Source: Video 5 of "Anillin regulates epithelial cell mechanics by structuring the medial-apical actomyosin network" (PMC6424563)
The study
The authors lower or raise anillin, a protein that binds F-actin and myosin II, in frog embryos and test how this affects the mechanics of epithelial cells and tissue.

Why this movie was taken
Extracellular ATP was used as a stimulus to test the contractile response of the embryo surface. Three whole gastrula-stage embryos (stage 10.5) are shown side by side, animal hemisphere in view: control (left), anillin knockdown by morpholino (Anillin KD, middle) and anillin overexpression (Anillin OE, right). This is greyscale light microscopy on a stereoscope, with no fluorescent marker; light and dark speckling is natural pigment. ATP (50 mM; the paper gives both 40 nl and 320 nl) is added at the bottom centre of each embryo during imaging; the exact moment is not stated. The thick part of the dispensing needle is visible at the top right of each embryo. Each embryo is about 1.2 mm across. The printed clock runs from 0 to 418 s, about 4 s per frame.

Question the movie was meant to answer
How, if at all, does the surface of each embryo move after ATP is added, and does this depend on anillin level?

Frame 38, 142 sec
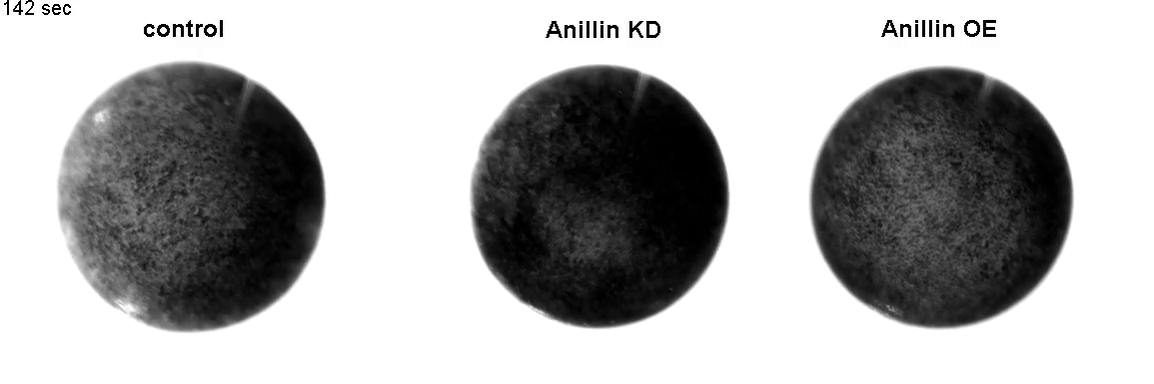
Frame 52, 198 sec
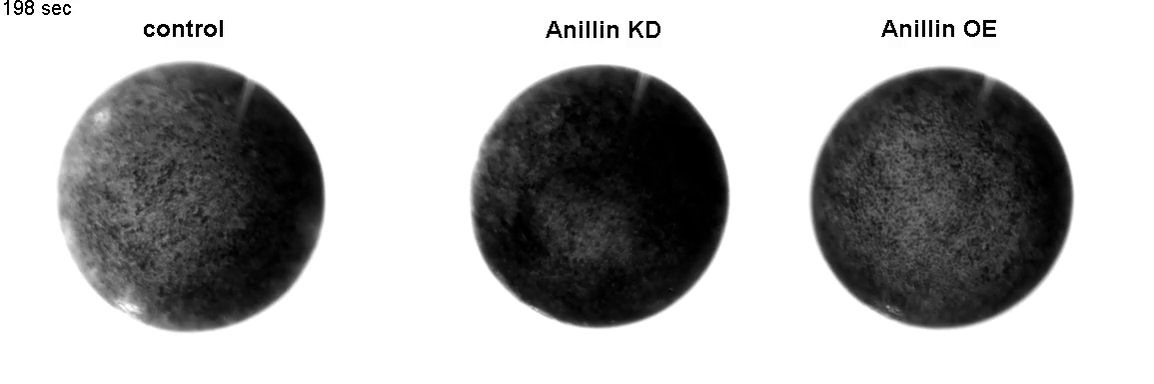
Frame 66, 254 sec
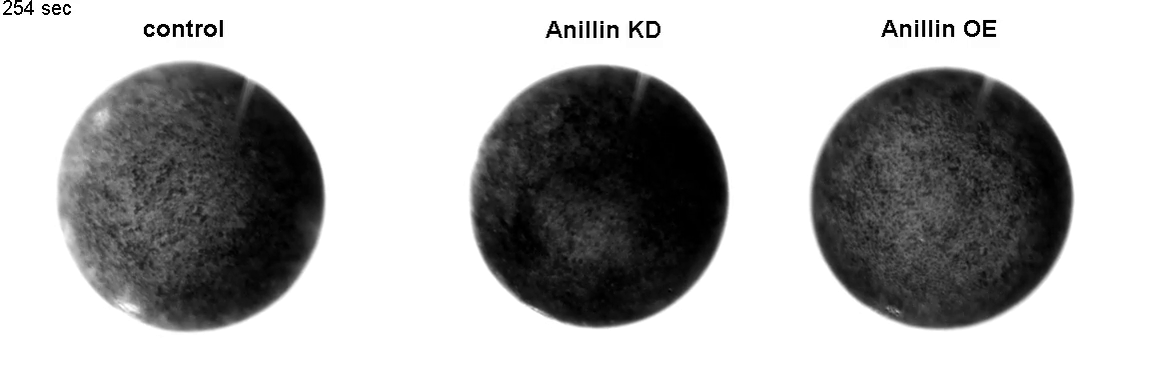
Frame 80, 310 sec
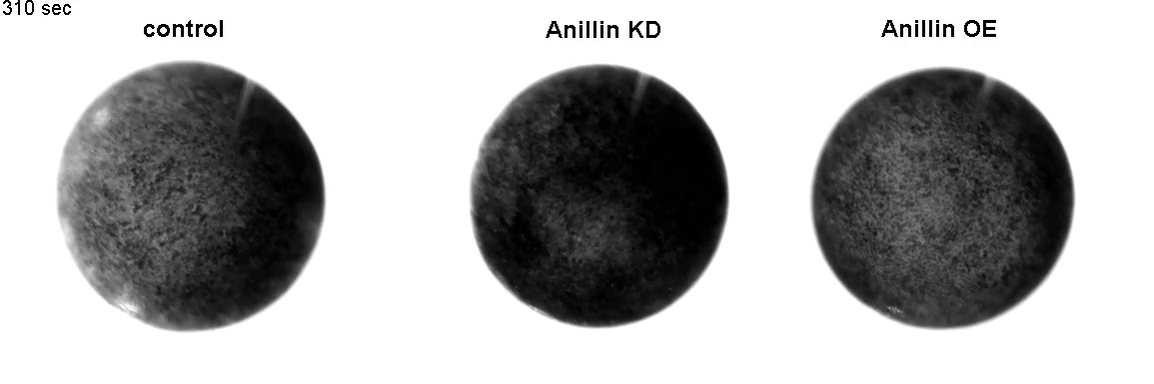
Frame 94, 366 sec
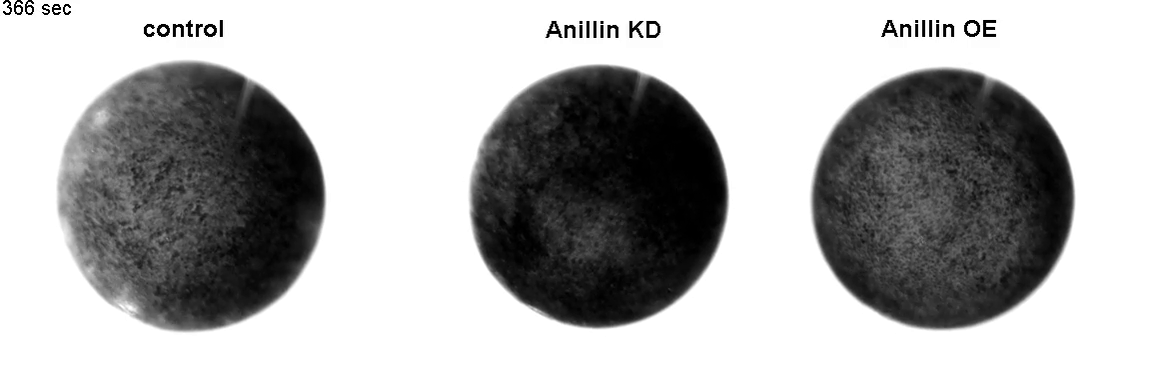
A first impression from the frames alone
The sheet with excess anillin extends by about 14% after a stimulus expected to contract it. Pigment speckles separate from about 100 s to the end, so the visible cap gains about 14% in area (notes' tracking), while the outline radius changes by only about 0.2%. Pigment crowds by roughly 10% beside the lower margin. Rolling or drift alone should not give a net gain across the cap. ATP is known to contract this epithelium, so extension is unexpected. I infer two main options: cells at the margin or out of view contract and pull the cap outward, or the cap loses resting tension and yields. A third is that the dome changes profile and exposes more of its slope in projection.

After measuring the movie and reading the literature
Frog cap with extra anillin spreads after ATP
In one frog embryo with extra anillin, the visible top barely shrank after ATP, a chemical that normally makes this skin contract, and then spread by about 15% in area within seven minutes; why is not shown, but skin out of view may have pulled it outward.

The cause of this spreading cannot be settled here: there is one overexpression (OE) embryo, no buffer-only control, no side view and no tension readout. The spreading itself is real. From about 90 s the pigment of the OE cap separates, and projected area gains 15.1% by 418 s while the outline radius gains 0.2%. Matching frame 4 directly to frame 107 gives 13.4%. Of 185 patches, 173 gain in projection and all 185 gain when placed on an assumed sphere. The same tracker sees the control contract by about 4% over the cap and recover with a 2% overshoot, and the knockdown stay nearly still.

A change of viewing geometry does not explain it. A roll of the observed size changes area by 0.2%. Flattening the dome to 40% of its height adds under 2% near the pole, where about 12% is seen.

One part of the first reader's case fails. Pigment does crowd by 11% in length near the lower margin in the picture, but on a sphere that spoke is +1.9% and the lower patches gain about 10%. The crowding is foreshortening, so it is no evidence of contraction there. At 86 s the lower cap does contract by about 3%, briefly.

I still lean towards pulling by tissue beyond the tracked area, at about 45%. Outflow is greatest to the right and below, the pipette points to the lower side, and ectoderm and marginal zone are known to contract to this kind of stimulus. A loss of about 10% over the rest of the visible hemisphere would be enough. But no contracting region is seen at the end, and the patch at the needle tip itself expands. Yielding of the cap, or something particular to this embryo or its needle, are each about 25%.

The paper says contraction lasts longer when anillin is raised. Its index measures pigment shift along a line, not area. In this movie OE pigment shifts further toward the lower margin than control pigment, so a cap that is extending could score as contracting. That concerns this embryo only; the published OE kymograph shows no obvious fan-out, and the paper's index came from 15 OE embryos that I could not measure.

Tissue stretching beside a contraction is a known kind of event. The nearest paper opened reports contraction and recoil without net extension in the passages read. What remains new is net extension in one embryo; repeat embryos with surface strain in 3D and a buffer control would decide.

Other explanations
1. The cap itself loses tension and yields (about 25%). For: broad gain, 185 of 185 patches on a sphere; still rising at 418 s; control also overshoots slightly. Against: the paper finds more stored medial-apical tension in OE cells and raised F-actin after ATP (Fig 4E). Tension not measured here.
2. Embryo-specific mechanics: needle contact, plume flow or an odd embryo (about 25%). For: n = 1; the surface shifts 5-6 px (3 degrees) up and right at 50-86 s, before extension; published OE kymograph shows no obvious fan-out. Against: extension goes on for 5 min after that shift; the other two embryos, also with a needle, do not do it.
3. Dome changes profile (<5% as main cause). Lowering it to 40% of its height would add about 1.6% in area at r/R = 0.23, against about 12% seen for r<30 px. True 3D shape was not measured, so it may contribute at the flanks.
4. Roll, zoom or tracking error (<1%): roll null -0.2%, outline fixed, second method agrees.
5. Normal epiboly (<2%): pre-ATP flat, though only over about 25 s.

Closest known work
Nearest, opened in part: PMC12516192. Same tissue, stage and kind of stimulus; contraction of about 2 min, then relaxation and recoil; marginal zone responds, vegetal endoderm does not. No anillin change, and no net cap extension in the passages read. What is left as new: net extension of the visible cap beyond its starting area, in one OE embryo.
PMC6424563 (source, passages opened): same embryo; longer contraction with OE; no area strain after ATP.
PMC3011006 (passages opened): induced contraction fits apical tension on a viscoelastic tissue; notes that fast apical contraction requires stretch elsewhere. Same principle, other region and stimulus.
PMC10918254 (passages opened): wounding reveals epithelial excitability; no cap spreading in the passages read.
PMC11001887 (abstract only): actomyosin pulses expand a Drosophila epithelium; different tissue.
Joshi 2010, Kim 2014 and Higashi 2016 were not found and not read.

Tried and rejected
Crowding at the lower margin as sign of contraction: I first read it so; on a sphere it vanishes. Zoom, rigid roll and dome flattening as main cause, tracker drift (the tracker finds control contraction and a flat KD). Needle glint as second ATP release: it returns at frames 64-76, after expansion had begun. Cell-level repeat in Video 6: too few cells, bath ATP, vertices judged by eye.

